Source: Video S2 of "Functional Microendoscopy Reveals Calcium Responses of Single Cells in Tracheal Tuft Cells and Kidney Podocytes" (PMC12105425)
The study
The authors build a thin (360 µm) multicore-fiber microendoscope with a GRIN lens and use it to record fluorescence signals from cells in mouse organs and cultures.

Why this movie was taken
It tests imaging in the trachea of a living, urethane-anaesthetised, breathing mouse. TRPM5-Cre drives the calcium sensor GCaMP3 in tuft cells (grey scale, brighter when calcium rises). The probe enters through a small hole into a tracheal segment isolated from the airflow by a breathing tube. A pump delivers denatonium benzoate, a bitter substance (10 mM; flow given as about 2 µl/s in the text, 2 µl/min in the supplement); an on-screen mark indicates stimulation. Single wide-field view, round field about 145 µm across. The fiber-core pattern is removed by interpolation, a background level is subtracted from each frame, and in vivo frames are shifted to correct for movement, so the field border may move. Recorded at 7.6 frames per second, interpolated to 30 for real-time playback. Scale bar 20 µm.

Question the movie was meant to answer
Does the GCaMP3 signal of tuft cells change when denatonium is applied in the living animal, and if so how and when?

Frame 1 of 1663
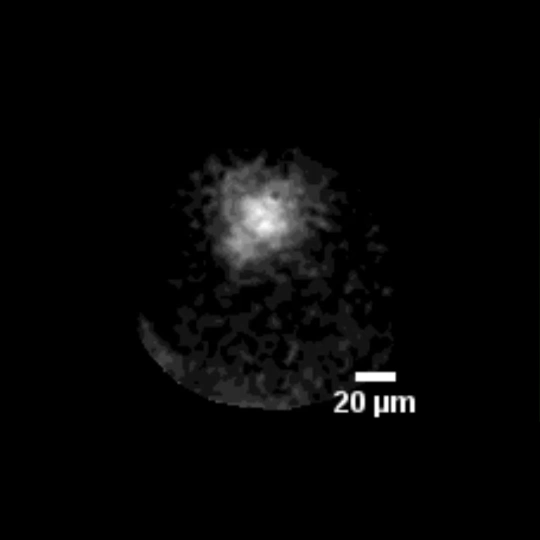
The tracheal lining of this living mouse contains scattered tuft cells, solitary chemosensors set among ciliated and secretory cells, with their apical tips facing the airway lumen. From other work, bitter compounds bind Tas2r receptors on these cells. G-protein signalling then activates PLCβ2, and IP3 releases calcium from the endoplasmic reticulum. That calcium opens TRPM5, sodium enters and depolarises the cell, and acetylcholine is released, which can speed up neighbouring cilia and excite sensory nerve endings that trigger protective breathing reflexes. Denatonium will probe the calcium step, since GCaMP3 brightens as cytosolic calcium rises.

No stimulation mark is shown, so this looks like the resting state. One group of GCaMP3 signal stands out from an almost dark epithelium, as expected for a sparse cell type. Its brightest core is roughly 20 µm across, within a dimmer halo of about 45 µm with a lobe on one side. A tuft cell is only about 10 µm wide, so this is probably one cell or a few close together, blurred by out-of-focus light in wide field. Brightness here does not prove activity: GCaMP3 abundance, distance from the probe and resting calcium all contribute, so only a change over time will be informative.

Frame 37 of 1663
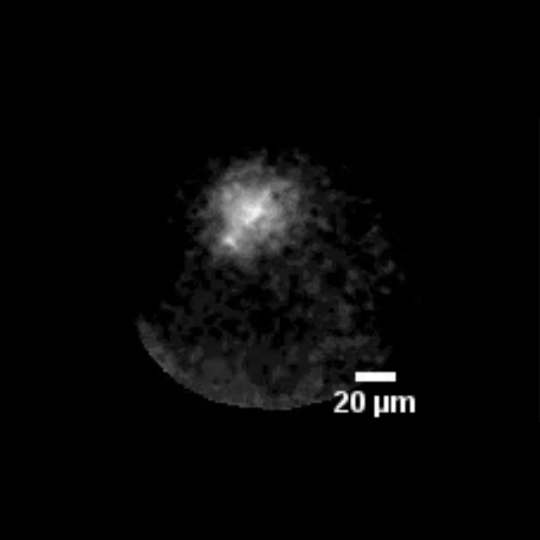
The tuft cells still appear to be at rest: about 1.2 s has passed with no stimulation mark, and GCaMP3 brightness stays roughly level for most of that time, so the movie gives no sign of a sustained calcium rise. Their resting GCaMP3 signal will be the baseline against which any denatonium response must be judged.

At the very end the bright core narrows and sits about 5 µm to one side, while a small bright spot appears in the side lobe. The tissue probably moved under the probe, since breathing or a pulse can shift or tilt the tracheal wall, and a wide-field probe would then show the same cells at a different focus. A local calcium rise in a second cell within the lobe is possible, but the spot is only about 5 µm wide, is seen at a single moment and comes with a reshaping of the whole group. It would need to persist while the core holds still to count as activity.

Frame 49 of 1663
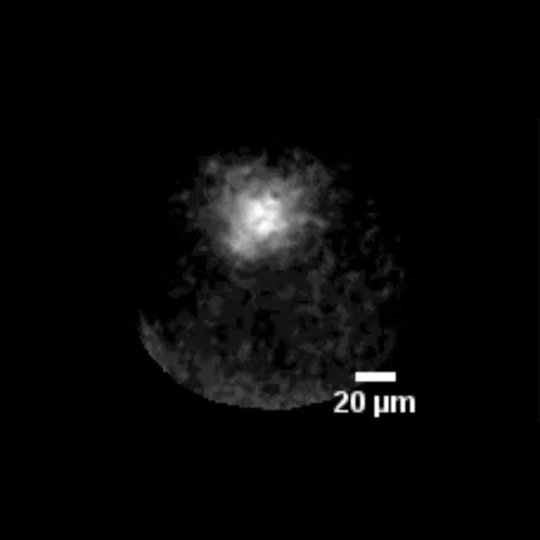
The tuft cells are still in their unstimulated state at about 1.6 s, with no denatonium mark, and the small spot in the side lobe now looks unlikely to have been a calcium event. It is lost within about 0.07 s, roughly one camera exposure, leaving only diffuse GCaMP3 signal in the lobe. In other cells GCaMP3 typically takes a few hundred milliseconds to dim as calcium is pumped out of the cytosol, so a true transient should have faded more gradually.

Over the same 0.4 s the core broadens back to nearly 20 µm, looks somewhat brighter and lies about 5 µm from where it was. Because position, shape and brightness change together, the tracheal wall probably shifted or tilted with breathing or pulse, bringing more of the cells into focus. A small spontaneous calcium rise in the core cannot be excluded, so the resting baseline should be taken over several such fluctuations.

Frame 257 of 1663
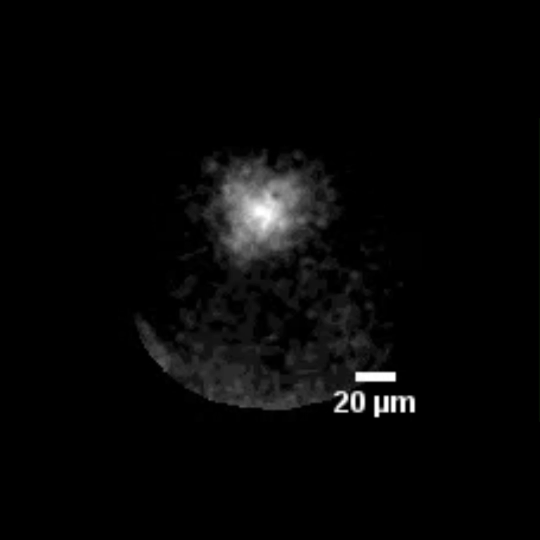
The tuft cells remain at rest through about 8.5 s, with no denatonium mark and no sustained change in GCaMP3 signal, but the tracheal wall keeps moving under the probe. Near 2.6 s the bright core jumps about 4 µm sideways and dims, a smaller jump follows near 3.8 s, and each reverses within about 0.3 s. At 2.6 s the spot in the side lobe brightens again with the displacement, which supports reading its first appearance as moving tissue rather than a calcium event. Between jumps the core also creeps about 2 µm along the wall, while the lobe fades slightly.

The jumps come about 1.3 s apart. Urethane-anaesthetised mice breathe roughly 140 times a minute in other work [PMC3728022], so these are probably not every breath, but could be deeper breaths, swallows, or breaths caught only now and then by the slow recording. Cytosolic calcium itself probably sits near a steady level, held by pumps that return it to the endoplasmic reticulum or export it. A denatonium response should exceed these fluctuations and outlast them.

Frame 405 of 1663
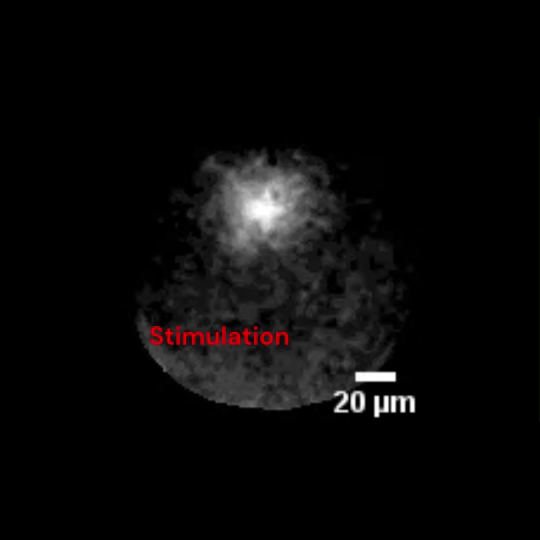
The tuft cells reach the start of the stimulation period without a clear calcium response: the mark has only just appeared, at about 13.4 s. Before it, the GCaMP3 core brightens modestly between about 9 and 12 s, widening from 14 to 16 µm, and then falls back. This happens while the group drifts about 2 µm along the wall and the surrounding epithelium brightens too, so movement or the per-frame background subtraction probably contributes, although a small spontaneous calcium rise is possible.

A sharper disturbance follows at about 12.8 s. The core jumps about 3 µm and brightens for one exposure, then stays unusually dim until about 13.3 s. The tracheal wall probably shifted, perhaps with a breath or as the delivery line was started. The signal now recovering from that dip is still no brighter than at 10 to 11 s.

Denatonium must still fill the segment and diffuse through airway surface liquid and mucus to the apical tips, and the mark is too recent for the absence of a response to mean anything. Because the cells were disturbed just before it, the baseline is best taken over the whole first 13 s.

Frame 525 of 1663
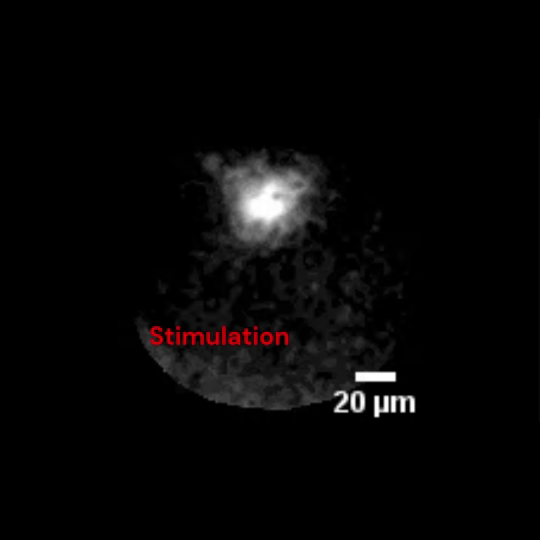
The tuft cells now appear to respond to denatonium: their GCaMP3 core starts brightening as the mark appears, passes every resting value about 0.6 s later and is close to its plateau by about 15 s. The bright core grows from 14 to 16 µm across to about 20 µm and stays large until about 17.5 s, while the surrounding epithelium dims, so a general brightening or weaker background subtraction cannot explain the rise. A faint spot about 35 µm from the core brightens at the same time; it could be a second tuft cell, but it is too dim to be sure.

The rise fits bitter molecules reaching the apical tips while Tas2r signalling releases stored calcium through IP3; TRPM5 opening and acetylcholine release remain inferred. Its persistence for seconds suggests continued release or entry of calcium.

Movement contributes, however. The core drifts about 1.5 to 2 µm as it brightens, while the outer halo and side lobe fade, so light is concentrated rather than simply added, as a wall pressed into sharper focus would do. The small dark notch keeps the same place as the probe's border while the core moves, so it belongs to the probe and cannot show that the cells held still. The near-immediate onset after a jolt also makes a mechanical share plausible. Saturation hides the true peak.

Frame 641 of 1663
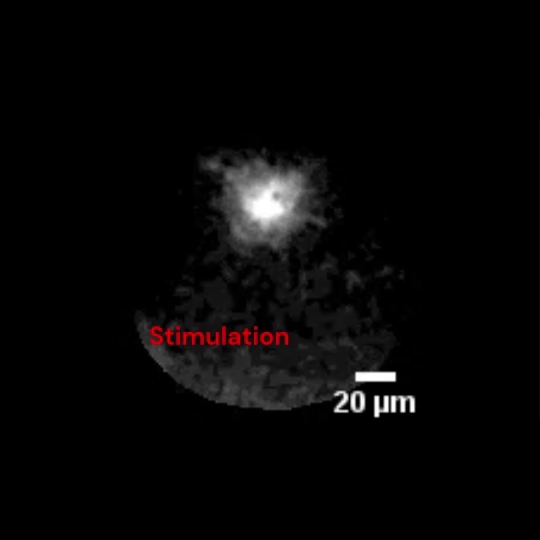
The tuft cells keep their calcium raised while the denatonium mark stays on, and the response begins to ease in the last 1.5 s. The bright GCaMP3 core holds at about 20 µm until 19.4 s, so the slight shrinkage at 17.5 s was not the start of a decline.

Between about 19.5 and 19.7 s the core jumps about 3 µm, grows to 22 µm and covers the small dark notch, then returns. A change this sudden, with a shift in place, is probably a breath or reflex moving the wall rather than a burst of calcium. The core settles about 1 to 2 µm from where it was and at about 18 µm, so the step down may partly reflect a new position or focus. It is still clearly larger than at rest.

A plateau of several seconds suggests that calcium release or entry roughly balances clearance by pumps. If the late dimming is calcium, receptor desensitisation or store depletion could explain it. The faint spot about 35 µm away also stays brighter than before stimulation, so a second responding tuft cell is possible, but nothing spreads across the epithelium between them.

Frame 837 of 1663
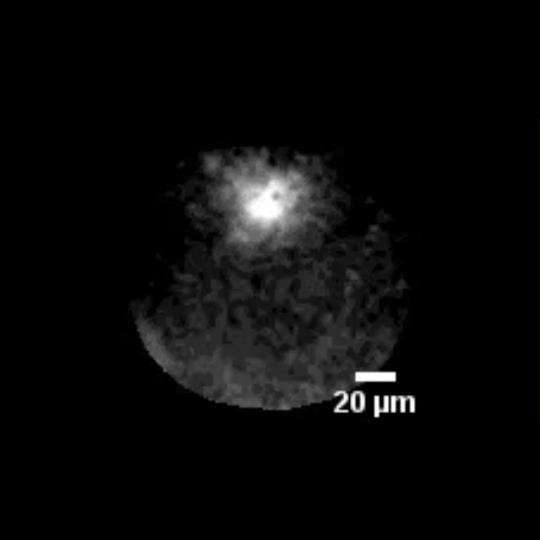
The tuft cells begin a slow decline in calcium as denatonium delivery apparently ends, but stay well above rest. The mark disappears at about 21.4 s. The bright GCaMP3 core then eases from about 18 to 17 µm across, losing roughly a fifth of its area once background changes are allowed for, while its position along the wall hardly changes. The faint spot about 35 µm away dims as well.

The decline is easy to miss because, from about 22 s, the surrounding epithelium switches repeatedly between a dim and a brighter level from one exposure to the next, and the core seems to shrink and swell with it. Changes shared across the whole field like this are probably background subtraction or stray light, so the larger core at 27.9 s is not a fresh calcium rise.

The pump's stop need not end the stimulus. Denatonium probably lingers in the fluid and mucus of this segment, which is cut off from the airflow, and could keep Tas2r signalling active. GCaMP3 itself would dim in under a second, so the slow fall points to continued calcium supply. If the mark tracks the pump, pressure from flow alone becomes a weaker explanation, although leftover liquid could still hold the wall in a new focus.

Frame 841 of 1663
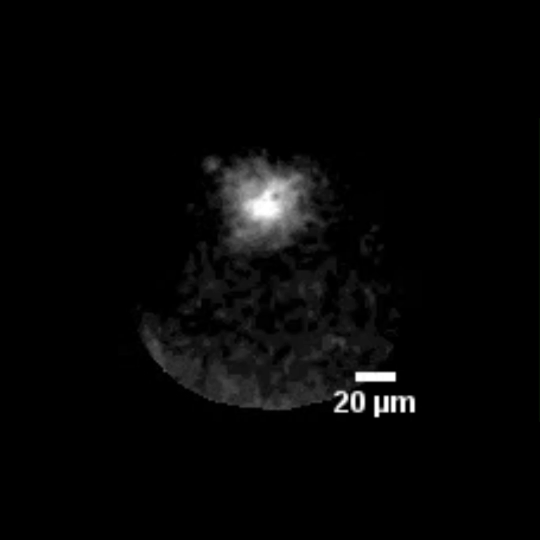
The tuft cells probably did not change their calcium much over this interval, which lasts only about 0.13 s, roughly one camera exposure. The saturated GCaMP3 core loses some of its extent, mainly beside the small dark notch, while the dim signal across the surrounding epithelium falls too. A drop shared by cells and surroundings points to a different background subtraction or a slight tilt of the tracheal wall, rather than calcium clearance in the tuft cells alone.

GCaMP3 usually takes a few hundred milliseconds to dim even when calcium falls quickly, so a real decline should continue over the coming second. This reversal supports the earlier suspicion that part of the core's regain by 27.9 s was not calcium. The core and notch keep their positions and the core remains saturated at about 28 s, so the response to denatonium has not clearly ended.

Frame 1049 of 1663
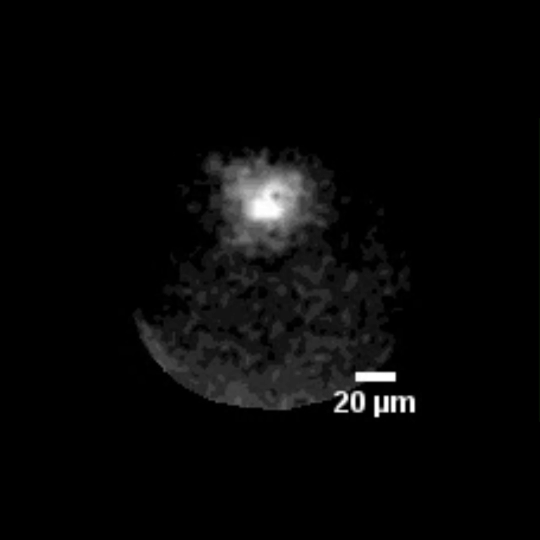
The tuft cells continue to lose calcium signal, and by about 30 to 33 s their GCaMP3 core is back to roughly its resting width. The bright core narrows from about 16 to 17 µm at 28 s to about 14.7 µm, within the 14 to 16 µm seen before denatonium. It does so without moving noticeably along the wall and without the outer halo spreading, so neither sideways drift nor a simple return to the earlier focus explains the fall. Falling calcium is therefore the better reading, and it is also the best sign that the earlier rise was partly real.

The fall takes about 10 s after the mark disappeared, much longer than GCaMP3 needs to dim. Clearance probably only slightly outpaced calcium supply while denatonium was diluted in the isolated segment or receptors desensitised.

From about 33.5 s the core regains a little, to about 16 µm at 35 s, without a matching rise in the surrounding epithelium. This could be a small rebound in calcium or a slight change in focus; it is within the highest resting values and much weaker than the response during stimulation.

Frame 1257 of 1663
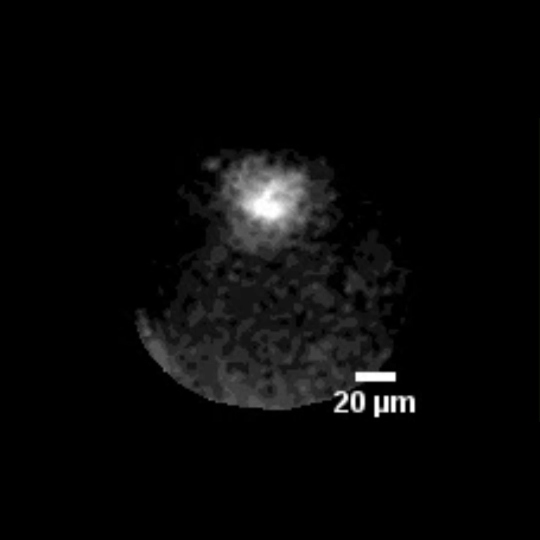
The tuft cells hold a nearly steady GCaMP3 signal from 35 to 42 s, close to but slightly above most of their resting values. The bright core stays about 16 µm across, with no further easing beyond the flicker, and in the same place along the wall. Calcium supply and clearance therefore appear to balance again, about 20 s after the stimulation mark disappeared.

The core lies where it lay during much of the stimulation, yet is clearly smaller than the 20 µm reached then. Position alone therefore cannot account for the larger core under denatonium, although a change in depth still could. The remaining small excess over rest may be slight residual calcium, perhaps from denatonium left in the mucus, or simply the better focus that the wall has kept since stimulation.

The faint spot about 35 µm away also remains a little brighter than before stimulation. The surrounding epithelium shows only shifting, patchy signal, giving no evidence of a delayed response in another tuft cell.

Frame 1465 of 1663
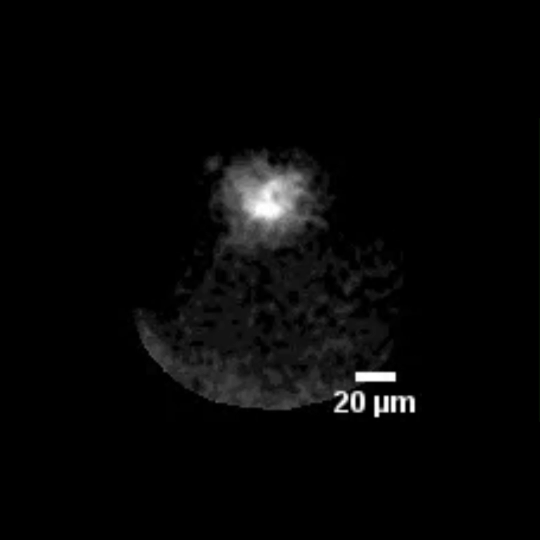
The tuft cells show at most a slight further easing of calcium, with no new response through about 49 s, some 27 s after the stimulation mark disappeared. Their bright GCaMP3 core holds its place and goes from about 16 to about 15 µm across. The surrounding epithelium and the halo dim over the same time, so background subtraction or bleaching accounts for part of the change, and what is left is close to the flicker.

The core is now within its resting range, about 14 to 16 µm. If calcium is still falling, pumps are removing it only slightly faster than release and entry supply it. The outer halo remains tighter than before stimulation, so the wall has probably not returned to its earlier position or focus; the match in core size is therefore consistent with a reversible response, but saturation and this lasting shift prevent a firm claim of full recovery.

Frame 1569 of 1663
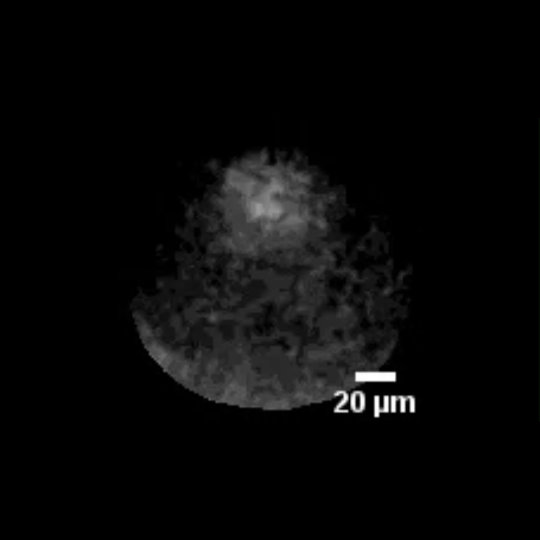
The tuft cells hold their GCaMP3 signal nearly level until about 52.2 s, without clear further easing, and then appear to lose it within a single exposure. By 52.3 s the core is far dimmer and no longer saturated, well below its level before denatonium.

Calcium clearance is an unlikely cause. In other cells GCaMP3 dims over some 200 ms or more [PMC4630588], and a sudden fall below the resting signal after some 20 s of near-constant brightness is hard to explain by pumps, receptor desensitisation or denatonium washout. The surrounding epithelium brightens at about the same moment, starting one exposure earlier, which also argues against bleaching or weaker excitation.

More probably, a breath or reflex movement carried the tracheal wall away from focus, or fluid or mucus came between probe and cells, scattering their light. The remaining core stays in almost the same place, so the displacement would be mainly in depth. Rapid return of brightness would favour movement; this drop should not yet count as recovery from bitter stimulation.

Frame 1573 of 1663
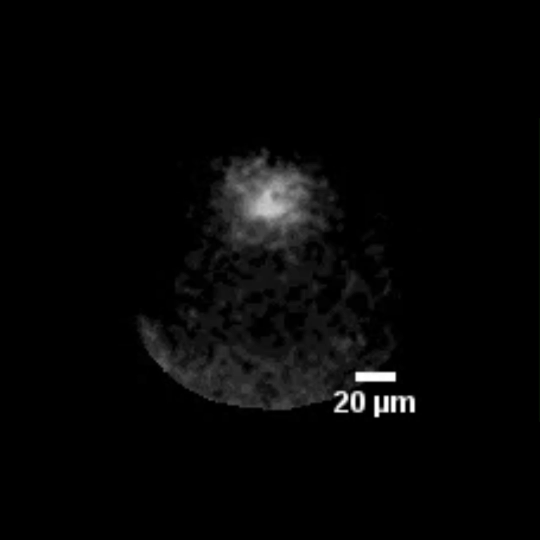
The tuft cells regain roughly half of their lost GCaMP3 brightness within about 0.13 s, roughly one camera exposure, so the drop at 52.3 s was very probably not calcium leaving their cytosol. The core reappears close to its earlier place but is not yet saturated, while the surrounding epithelium dims again.

A fresh calcium rise could brighten GCaMP3 this fast in principle, but the denatonium response took more than a second to build, and nothing suggests a new stimulus. Most likely a breath or reflex movement briefly carried the tracheal wall out of focus and is letting it return; passing mucus or fluid is less likely but possible.

The core is still clearly below its earlier level. Part of that shortfall comes from the drop in signal across the whole field, and refocusing may be incomplete, so recovery from the bitter stimulus cannot be judged from this moment.

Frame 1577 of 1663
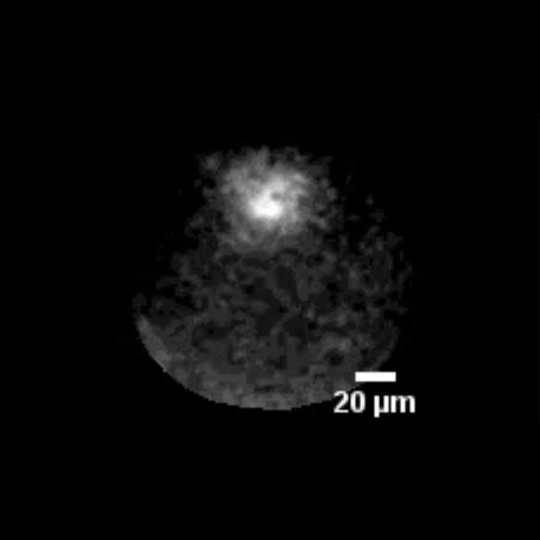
The tuft cells recover nearly all of their GCaMP3 brightness by 52.6 s, largely completing the return that followed the sudden drop. The core saturates again within the first half of this 0.13 s interval and then barely changes. It lies within about 1 µm of its earlier place, with the bright core about 14 µm across, slightly smaller than the 15 µm before the drop.

Most of the shortfall in the last note was therefore probably incomplete refocusing rather than eased calcium. A full loss and near-full recovery within about 0.3 s fits the tracheal wall moving briefly out of focus, perhaps with a breath or reflex. The surrounding epithelium also brightens this time, and a background change of that size would supply about a third of the last step.

Cytosolic calcium probably changed little throughout. The small remaining deficit could mean that the wall settled at a slightly different depth.

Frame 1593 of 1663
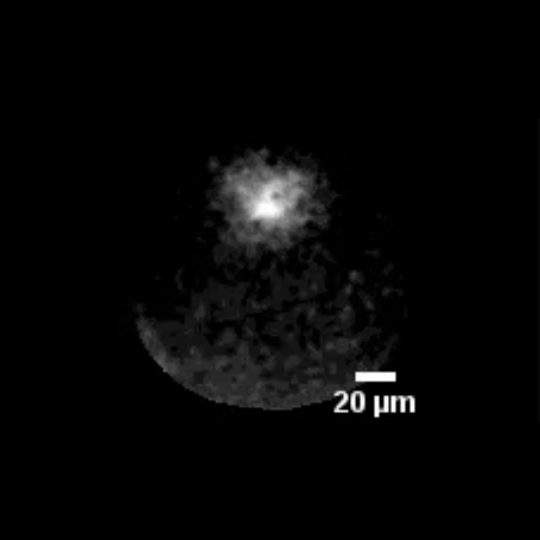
The tuft cells show no clear calcium change over this half second, to about 53.1 s, so the recovery from the sudden drop is largely holding. Their GCaMP3 core stays saturated and in place, about 12 to 14 µm across at the end, with small changes in its outline that come and go.

The surrounding epithelium dims over the second half of the interval, and the core and outer halo fade with it. A shared loss like this more likely reflects background subtraction or a slight tilt than calcium clearance in the tuft cells, which would mainly dim the core. That stability supports reading the drop at 52.3 s as a brief focus loss or obstruction, while slow recovery from denatonium remains possible but unresolved.

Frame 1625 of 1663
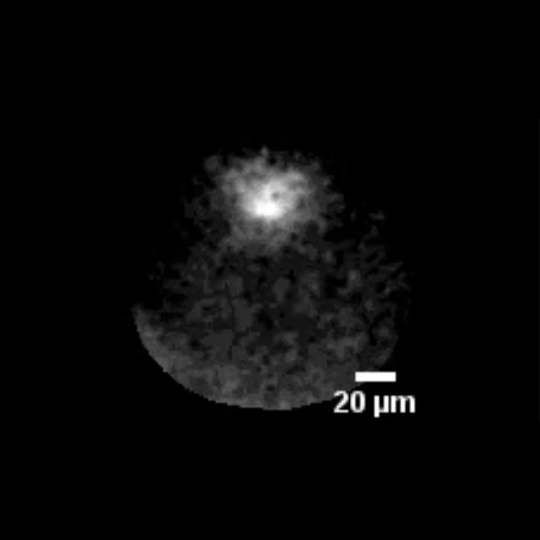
The tuft cells show no clear calcium change over this further second, to about 54.2 s. Their GCaMP3 core looks slightly weaker around 53.6 s, then regains its brightness and ends saturated in the same place, about 14 µm across, within the flicker seen before.

The surrounding epithelium brightens quickly between about 53.6 and 53.8 s and stays somewhat brighter to the end. This is unlikely to be calcium spreading from the tuft cells: TRPM5-Cre should leave most neighbouring cells without GCaMP3, the patches do not settle into cell-like spots, and the rise is broad. The core brightens in the same step and by a similar amount, so scattered light or a lower subtracted background is more likely than a calcium rise in either.

Some 33 s after the stimulation mark disappeared, no second response has appeared. Slow calcium recovery remains possible, but this interval adds no evidence for it.

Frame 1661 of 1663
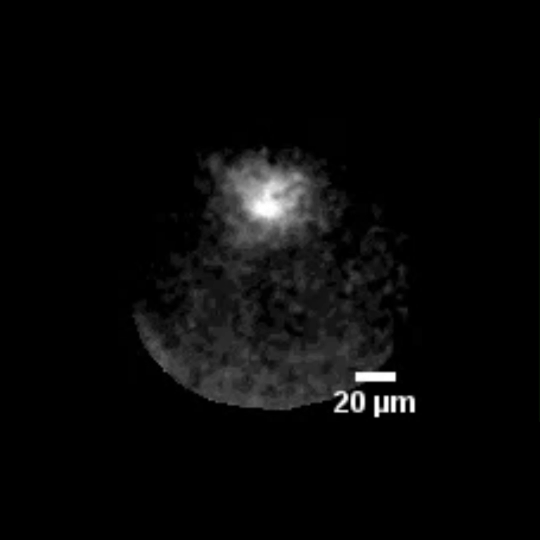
The tuft cells show no further calcium event through about 55.3 s, some 34 s after the stimulation mark disappeared: their GCaMP3 core stays saturated, in place and about 14 µm across, while the surrounding epithelium stays patchy and shows no new responding cell.

Over the whole movie, the tuft cells' GCaMP3 signal rises almost as soon as the mark appears, nears its plateau in about 1.5 s and stays high for about 6 s during stimulation. It starts to ease just before the mark disappears and is near its resting size about 10 s afterwards, as expected if calcium release and entry fall behind clearance while denatonium washes out or receptors desensitise. A small rebound near 34 s and a brief loss of signal at 52.3 s probably add little about bitter sensing.

The fall happens with the core almost stationary, which supports a reversible calcium response. The rise is harder to judge, because the wall jolted just before it and drifted during it. Saturation, bleaching and focus leave the amplitude uncertain, and without a vehicle control or repeat application, bitter detection remains the probable rather than proven cause.

